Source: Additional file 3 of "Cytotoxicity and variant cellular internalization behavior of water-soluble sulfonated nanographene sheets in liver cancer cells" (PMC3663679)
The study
The authors make water-soluble sulfonated graphene sheets, add them to cultures of two human liver cancer cell lines (SNU449 and Hep3B), and study how the cells and sheets interact, using viability assays, electron microscopy and live imaging.

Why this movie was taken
It is the control for a matching film of Hep3B cells given the sheets. According to the caption, no sheets were added here. Cells were grown overnight in glass-bottom wells as a non-confluent layer and filmed at 37°C, 5% CO2 with a ×60 oil objective. It is a single bright-field panel with no fluorescent marker; grey levels show only optical contrast. Each frame merges the in-focus light from eight planes 1 µm apart. Methods give 15 min between images, but the printed clock ends at 16:50:00, so the exact interval is unsure. Scale bar 10 µm. The iSkysoft logo is a software watermark. The paper does not identify the small round or dark specks in view.

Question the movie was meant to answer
How do Hep3B cells look and behave over about 17 h when no graphene sheets are added?

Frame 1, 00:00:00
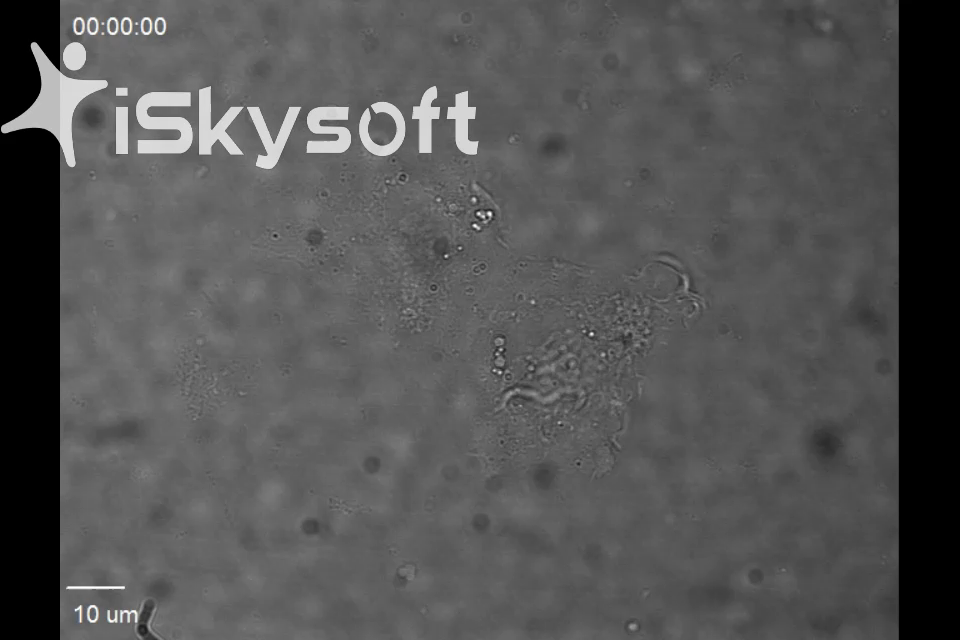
Hep3B cells are an adherent, epithelial-type human liver cancer line. They grip the glass through integrin adhesions, push their margins out with branched actin, and join neighbours through cadherin contacts; where a protruding edge fails to adhere, it folds back as a ruffle. Like many hepatoma cells, they commonly store fat in lipid droplets. With no graphene sheets added, the film tests their baseline: how much they spread, ruffle, move, divide or die unprovoked over about 17 h, so that any sheet-related behaviour can be judged against it.

At the start, the cells are attached and well spread, so thin that their margins barely show in this unlabelled light. The clearest cell, roughly 40 µm across, has a granule-rich interior and a curved, upstanding fold at its outer corner, probably an actin-driven ruffle. The wavy ridges over its body could be dorsal ruffles or membrane folds. A flatter neighbour lies against it, with a cluster of refractile droplets near its edge, probably lipid, though vesicles are possible. A faint granular patch farther away may be another very thin cell. Bare glass around the group leaves room to migrate. No cell is rounded for mitosis or blebbing; whether the folds are active, one frame cannot tell.

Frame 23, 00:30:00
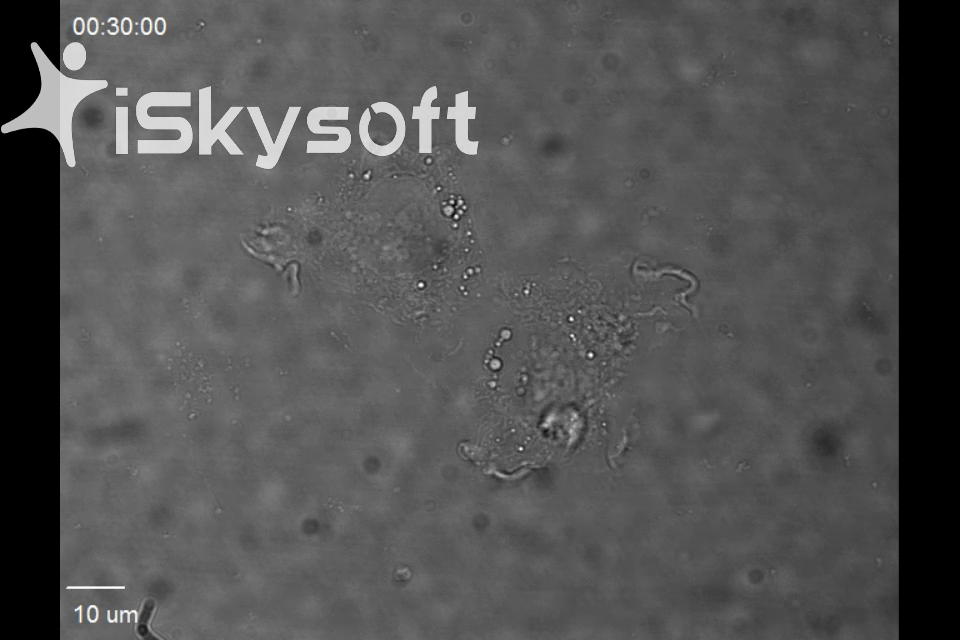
Both cells are actively ruffling, which settles the question left open by the first frame. The fold at the clearest cell's outer corner changes shape at every 10-min clock step, nearly flattening at 20 min before standing up again. Meanwhile its lower margin, almost free of folds at the start, raises a ridge about 17 µm long at 20 min, which has become a wavy fold at the corner nearer the neighbour by 30 min. The neighbour raises a fold on its far side by 10 min, loses most of it, then forms another. Branched actin is probably pushing these edges out repeatedly, with weak adhesion letting them lift and collapse. The largest folds face bare glass, consistent with contact damping protrusion between the cells.

The long ridge over the clearest cell is gone by 10 min, supporting a transient dorsal ruffle. A small bright ring then appears near its lower margin; low folds replace it by 20 min, and by 30 min a crater about 8 µm wide stands among them. It could be a circular dorsal ruffle, which Hep3B cells form within minutes of EGF or insulin (PMC9264614), closing into a macropinocytic cup, but no uptake is visible. The droplets rearrange locally while the cell bodies stay put, so this ruffling has not yet become migration.

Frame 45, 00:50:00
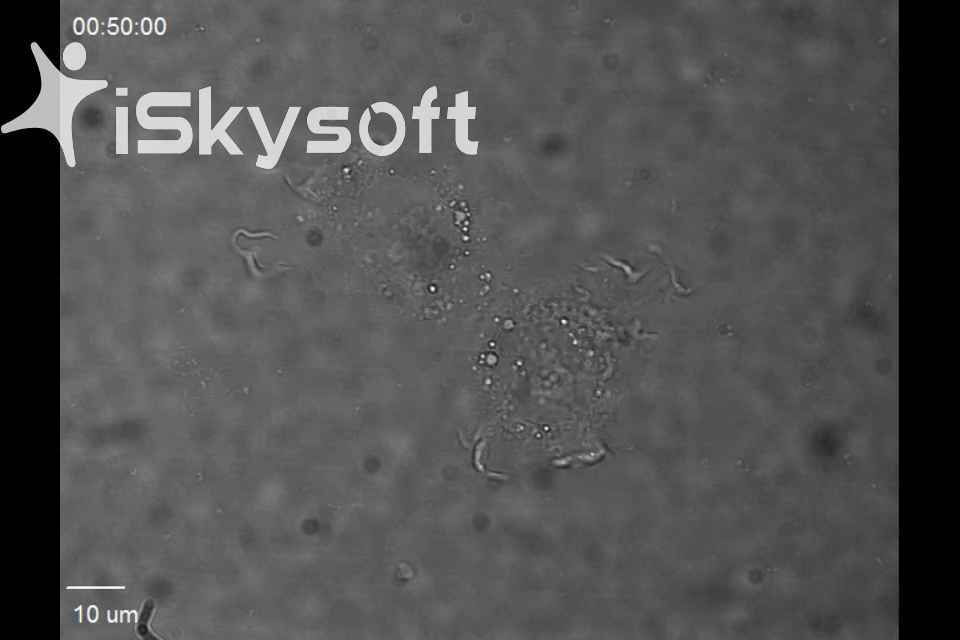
The clearest cell has closed or dissolved its dorsal crater within one 10-min step: it is gone at 40 min, too brief for a stable structure and in keeping with a circular dorsal ruffle. No large new vacuole is evident where it stood, so macropinocytic uptake remains unproven.

The same cell's lower margin appears to switch between spreading and folding. Its ridge gives way to a thin, nearly flat sheet at 40 min, while a fold rises at the adjacent corner; by 50 min folds stand at both lower corners. Probably the actin sheet advances, fails to anchor firmly and is pulled back by retrograde flow and myosin. The outer fold at its opposite corner breaks into two. The neighbour's fold shrinks to a short arc, then regrows forked, with another beside it.

Droplets in both cells loosen from chain or bunch, probably through cytoskeletal transport and flow. With protrusion at several corners and no dominant front, the cell bodies still hardly move.

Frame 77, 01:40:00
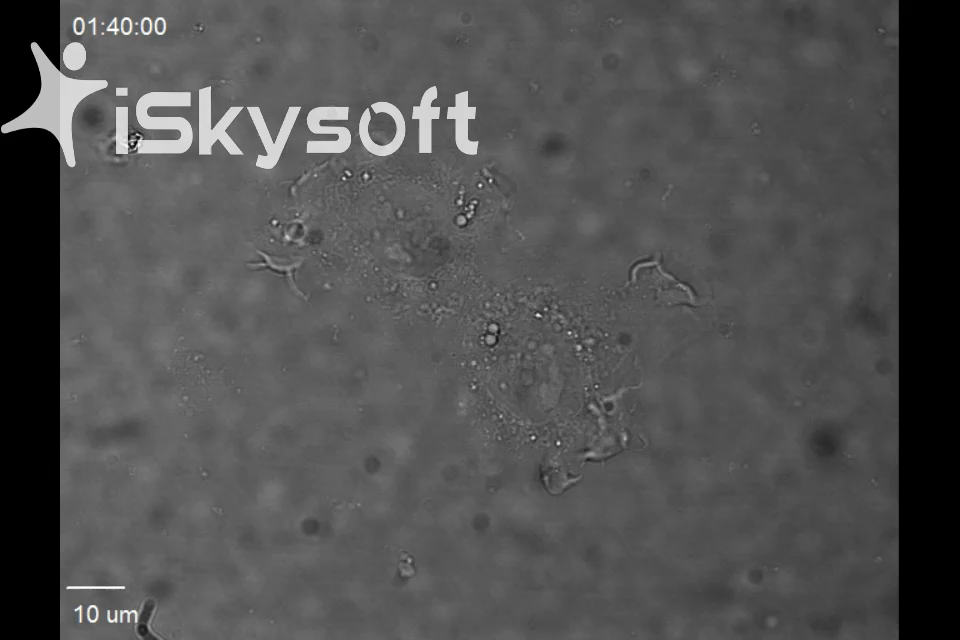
The clearest cell is still testing its whole free margin rather than committing to a front, though protrusion is now lopsided. A long ridge along its upper margin at 1:00 collapses to a short fold by 1:10, then returns as a thin sheet and stands up again by 1:40. The lower corner nearer the neighbour folds until 1:20 and then goes quiet, while the opposite lower corner crumples into a large, branched ruffle. Shifting local Rac and actin activity could explain this. The cell body has hardly moved.

The neighbour curls up a C-shaped fold by 1:20, which becomes forked; a ring about 4 µm wide lies beside it at 1:40, possibly a macropinosome or a closing ruffle.

The clearest cell's two largest droplets draw together, from about 6 to 2 µm apart, without visibly fusing. Its oval nucleus and nucleoli show more clearly, probably because overlying cytoplasm has thinned, though focus could contribute. Neither cell divides or dies.

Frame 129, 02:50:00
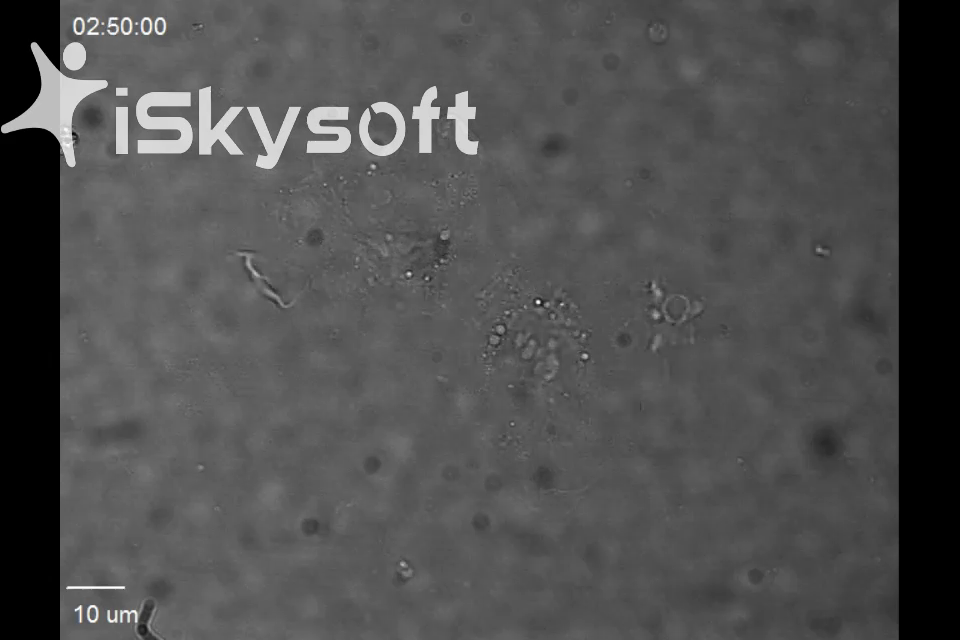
The clearest cell has shifted its ruffling back to the outer corner. The branched ruffle of 1:40 collapses by 1:50, and lower-margin folds then appear only briefly, the largest at 2:10, leaving a faint line by 2:50. The outer corner refolds throughout, ending with small folds around a ring about 5 µm wide, perhaps a circular ruffle or macropinosome; uptake is unproven. Local actin bursts thus still fail to establish a lasting front.

Inside, this cell's granules thin out below the nucleus and remain as an arc above and beside it. Organelle transport, or flattening of the lower cytoplasm, could explain this; a focus change could add to the fading. Several rounded bodies stand out in the nuclear region, probably nucleoli, though overlying vesicles are possible. The large droplets stay paired without fusing.

The neighbour's droplet string disperses and its largest droplet moves about 4 µm toward the perinuclear area. After brief folds on both sides, it raises one long outer ridge. Both cells stay put.

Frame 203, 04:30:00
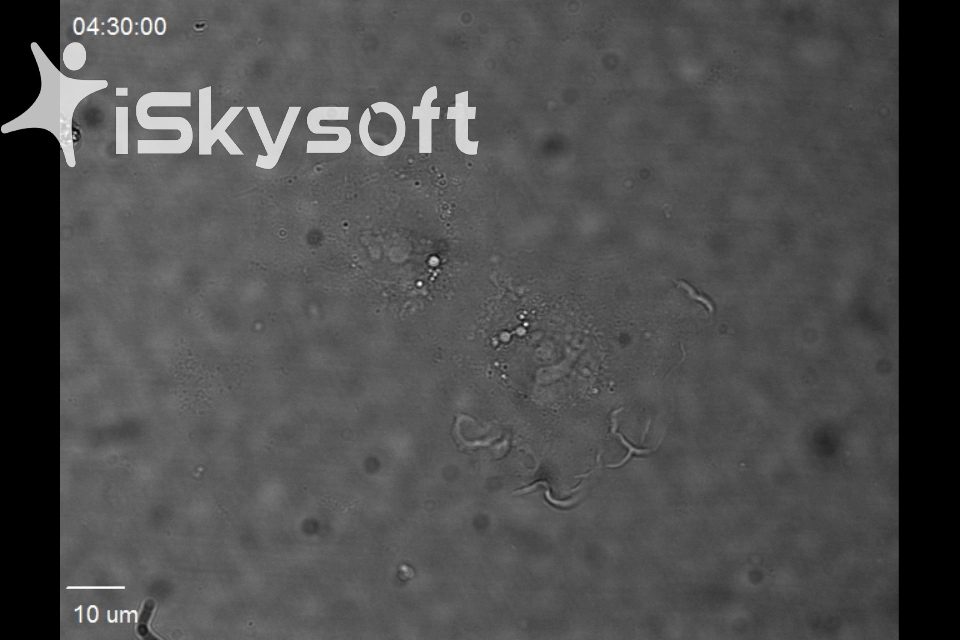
The clearest cell's actin bursts keep travelling around its free margin, still without setting up a stable front. The outer corner's ring breaks into crescents with a few small round bodies at 3:00. These are gone by 3:10, and no vacuole can be followed inward, so uptake stays unproven. The lower margin is already strongly folded at 3:00 and 3:10. Folding then spreads along the upper and outer edges, builds a large crumpled ruffle on the outer side at 4:00 to 4:10, and returns at 4:30 to the lower margin, where three separate folds stand. That margin extends a thin sheet at 3:50 but is folded again later, suggesting its adhesions do not hold.

The nuclear region drifts no more than about 3 µm. Its rounded bodies take on a more elongated, joined outline; nucleoli could be coalescing, or the nucleus turning. The two largest droplets swing around each other and remain separate.

The neighbour raises big curved folds at 3:30 and one more long fold along its upper side at 4:00, then quietens. Two rounded bodies, probably nucleoli, become clear inside it, consistent with interphase. Its largest droplet moves about 5 µm.

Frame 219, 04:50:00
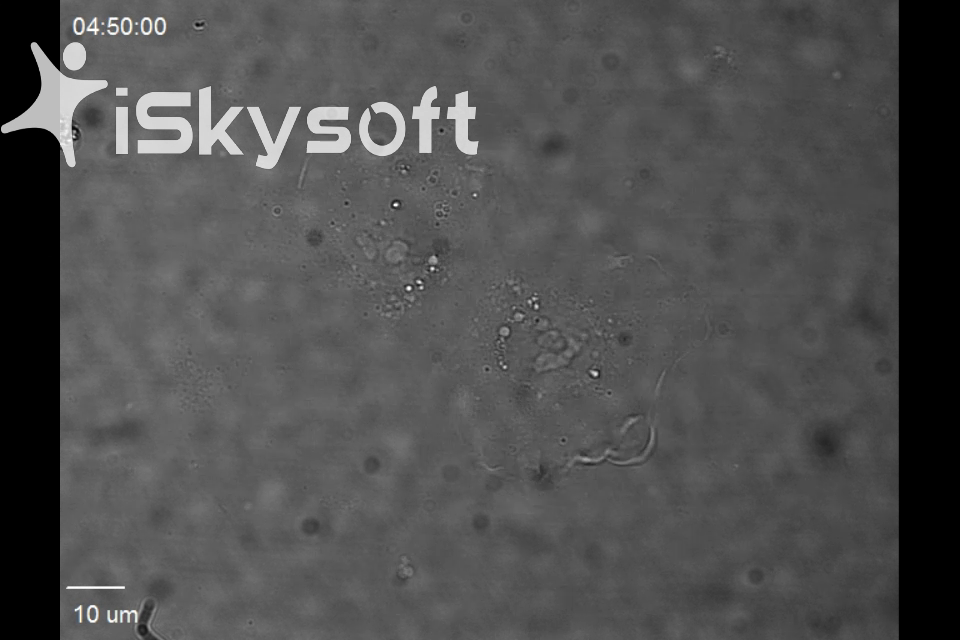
The clearest cell has merged its scattered ruffling into longer stretches of margin, but no stretch stays active long enough to lead. By 4:40, the three crumpled lower folds have given way to a smoother arc and a short fold, and a ridge about 15 µm long has risen along the outer side. By 4:50 that ridge has thinned to a faint edge line, and the strongest folding is at the outer lower corner, where the ridge loops. The activity may be spreading along the edge as a wave of actin assembly, though independent bursts fit too. The corner nearest the neighbour quietens.

Inside, the two largest droplets look drawn out at 4:40 but are round and separate at 4:50, so they have not fused; pulling or movement during the z-stack could explain this.

The neighbour's rounded vesicles or droplets become more conspicuous beyond its nucleus. One bright body probably moves about 5 µm inward after 4:40, suggesting motor transport or inward flow. Its nucleoli persist, and neither cell body migrates appreciably.

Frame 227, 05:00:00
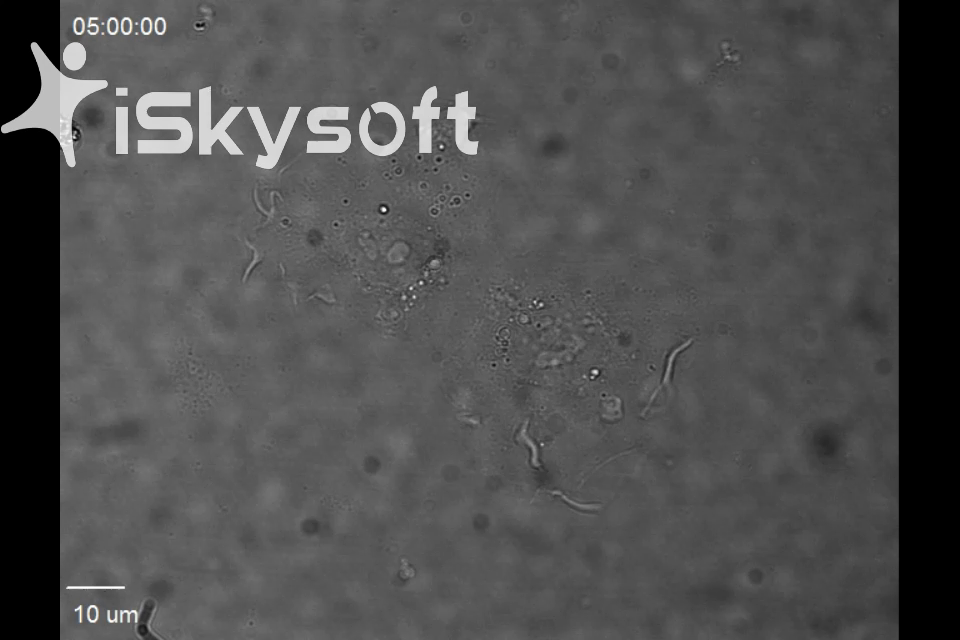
The neighbour has come out of its quiet spell and is ruffling strongly: at least four separate folds now stand along its far margin, where 10 min earlier there was only a faint line. Several sites probably switched on branched actin assembly within one interval, again on the side facing bare glass.

The clearest cell has dismantled its looped ridge and broken up its long stretch of ruffling. Folds now stand at separate points, one along the outer side and two at the lower margin. The lowest lies about 6 µm beyond the earlier ridge, so the thin sheet there has probably advanced before lifting. A rounded, sharply outlined body about 4 µm wide has appeared inward of the lost loop. The loop may have closed into a macropinosome, but a small dorsal ruffle fits too, and the step between was not captured.

The clearest cell's two largest droplets remain separate; their more ring-like look could be a focus change. Neither cell body migrates appreciably.

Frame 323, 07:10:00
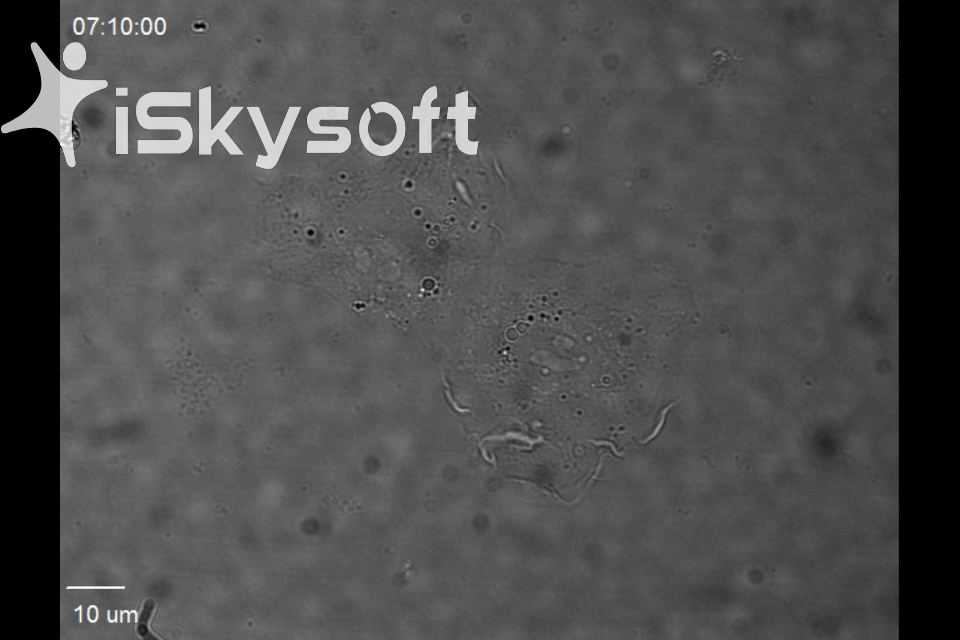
The clearest cell comes closer to favouring one side: from 5:20 its lower margin carries folds at every view, weakest at 6:10, and by 6:40 they form a nearly continuous ruffled arc. At 7:10 the largest fold stands several micrometres inside a thin outer edge, as if a ruffle had been swept rearward over fresh lamella by retrograde flow. Its nucleus barely shifts, so this is still not migration. The body left by the loop at 5:00 is gone by 5:10, and a bright 4–5 µm body among the folds at 6:00 is gone by 6:10, so uptake stays unproven.

The neighbour is quiet at 5:20 and folds its far side from 5:40 to 6:00. It then alternates, ruffling the opposite side at 6:20 and 7:10 but the far side again at 6:30 and 6:50, so local actin activation keeps moving instead of settling on one side. A bright body crosses its nuclear region between 5:10 and 6:00. It is still bright at 5:40, when most droplets nearby are dark, so it may be a particle on the surface.

In the clearest cell, nucleoli now look clearly separate, weakening the earlier idea of coalescence. Two ring-like droplets come from about 4 µm apart into contact without fusing. Droplets in both cells darken over the same period, so focus, not a change in their contents, probably explains it.

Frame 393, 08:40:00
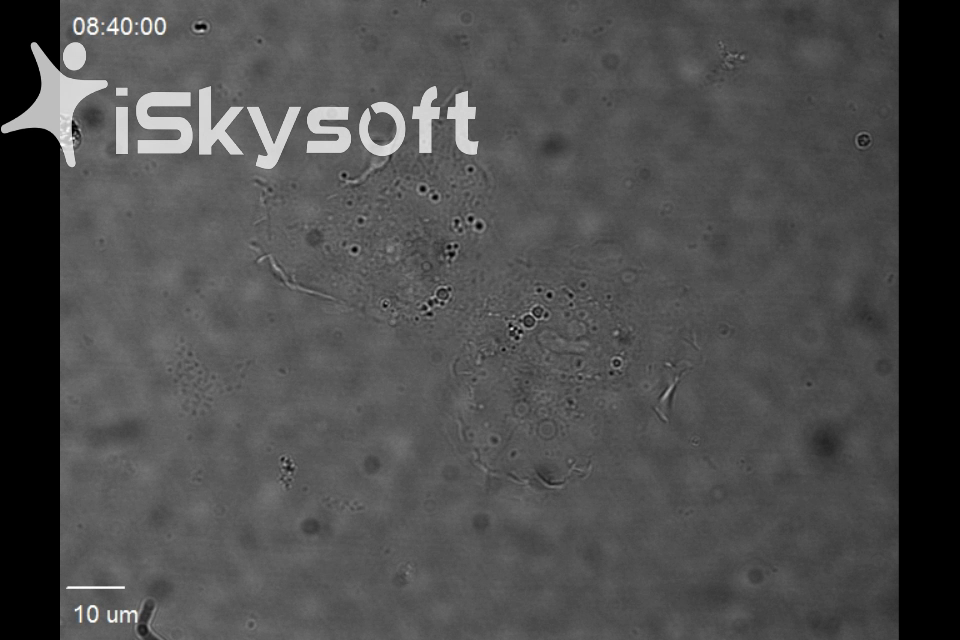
The clearest cell keeps its lower-margin bias without gaining ground. A large branched ruffle rises at its outer lower corner at 7:20 and mostly collapses by 7:30, and folds regrow along the bottom from 7:50. At 8:30 the corner nearer the neighbour raises a smooth curved fold about 16 µm long, the interval's last large burst, and loses it by 8:40. Only small folds then remain, about 2–3 µm short of the edge at 7:10, so the fresh lamella probably failed to hold its adhesions. A short-lived upper-margin fold at 7:40 and 7:50 shows protrusion is not confined to that side.

The neighbour's ruffling moves around its margin: its lower side at 7:30, the far upper corner by 8:10–8:20, then a 15 µm ridge on the far lower side at 8:40, fitting shifting actin activation.

Two faint rings about 3 µm wide now lie in the clearest cell's lower cytoplasm, possibly macropinosomes, though uptake was not seen. Its two large droplets shift about 4 µm together, still unfused, and its nucleoli again look elongated, perhaps through nuclear rotation or focus. A granular cluster, probably floating debris, touches the neighbour's edge at 8:20, lies between the cells at 8:30 and is gone from there at 8:40, so brief contact does not always lead to capture.

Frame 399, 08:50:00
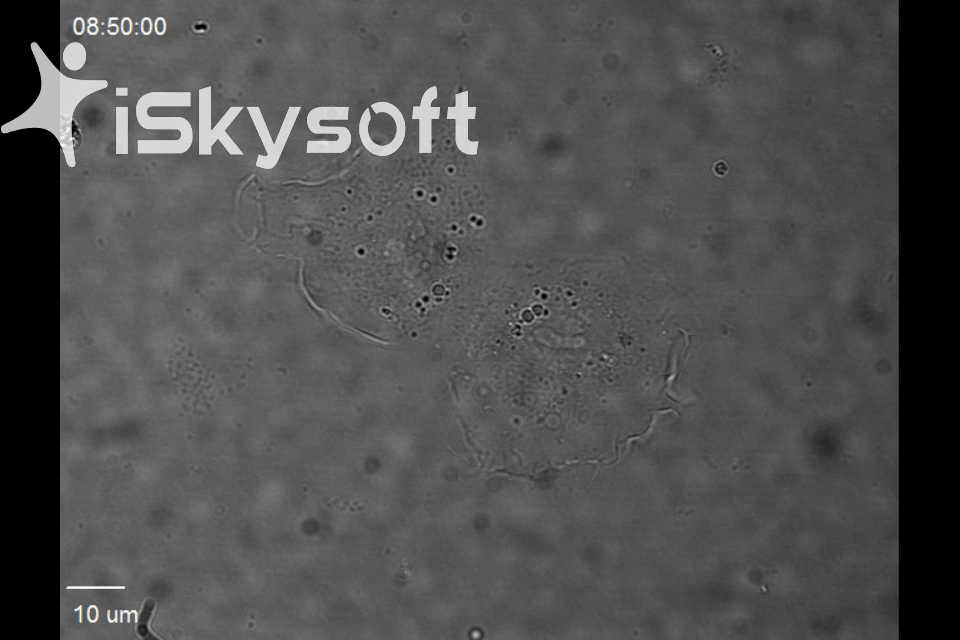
Both cells have switched on protrusion along much longer stretches of free margin. The neighbour, whose far lower ridge stood alone at 8:40, now pushes a thin, arc-edged sheet about 4 µm past its folded far upper corner and carries a long ridge along its upper margin. Its lower ridge is replaced by a smooth curve that draws in at the far end but advances about 4 µm nearer the clearest cell. Probably Arp2/3-driven sheets advance while actomyosin pulls in the indentation between them. This redistributes cell area without displacing the cell body.

The clearest cell joins its small lower folds into a scalloped rim reaching its outer corner, where a tall fold stands. Its bottom edge lies about 2 µm farther inward, so the lower-margin bias still gains no ground.

One faint ring in its lower cytoplasm persists, smaller and about 1–2 µm inward; a shrinking macropinosome fits, though focus could explain it. The large droplets stay paired and unfused.

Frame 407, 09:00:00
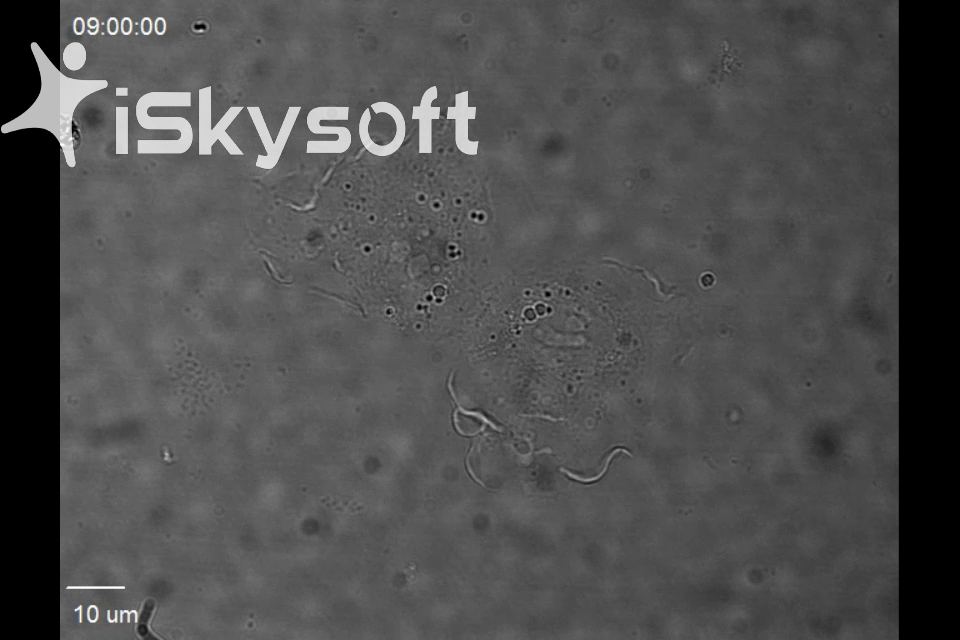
Both cells break up their long protrusive stretches within 10 minutes, so the broad activation at 8:50 was another transient burst. The clearest cell loses the tall fold at its outer corner and its scalloped rim. A large branched ruffle with a loop about 5 µm wide now stands at the lower corner nearest the neighbour, and a fold about 13 µm long rises on the upper outer margin. A curved lower fold lies about 3 µm beyond the old rim, so a sheet there probably advanced before lifting.

The neighbour's arc-edged sheet fades to a faint trace, and its upper ridge is replaced by a bent fold farther inward, consistent with weak adhesion and retrograde flow. Its lower ridge splits: one piece stands outward of the earlier indentation, while the piece nearer the clearest cell lies about 3 µm inward, undoing most of that recent gain.

The clearest cell's persistent faint ring can no longer be picked out. A new ring about 3 µm wide among the lower folds could be a closing ruffle or a macropinosome. Its paired droplets remain unfused, and neither cell body migrates.

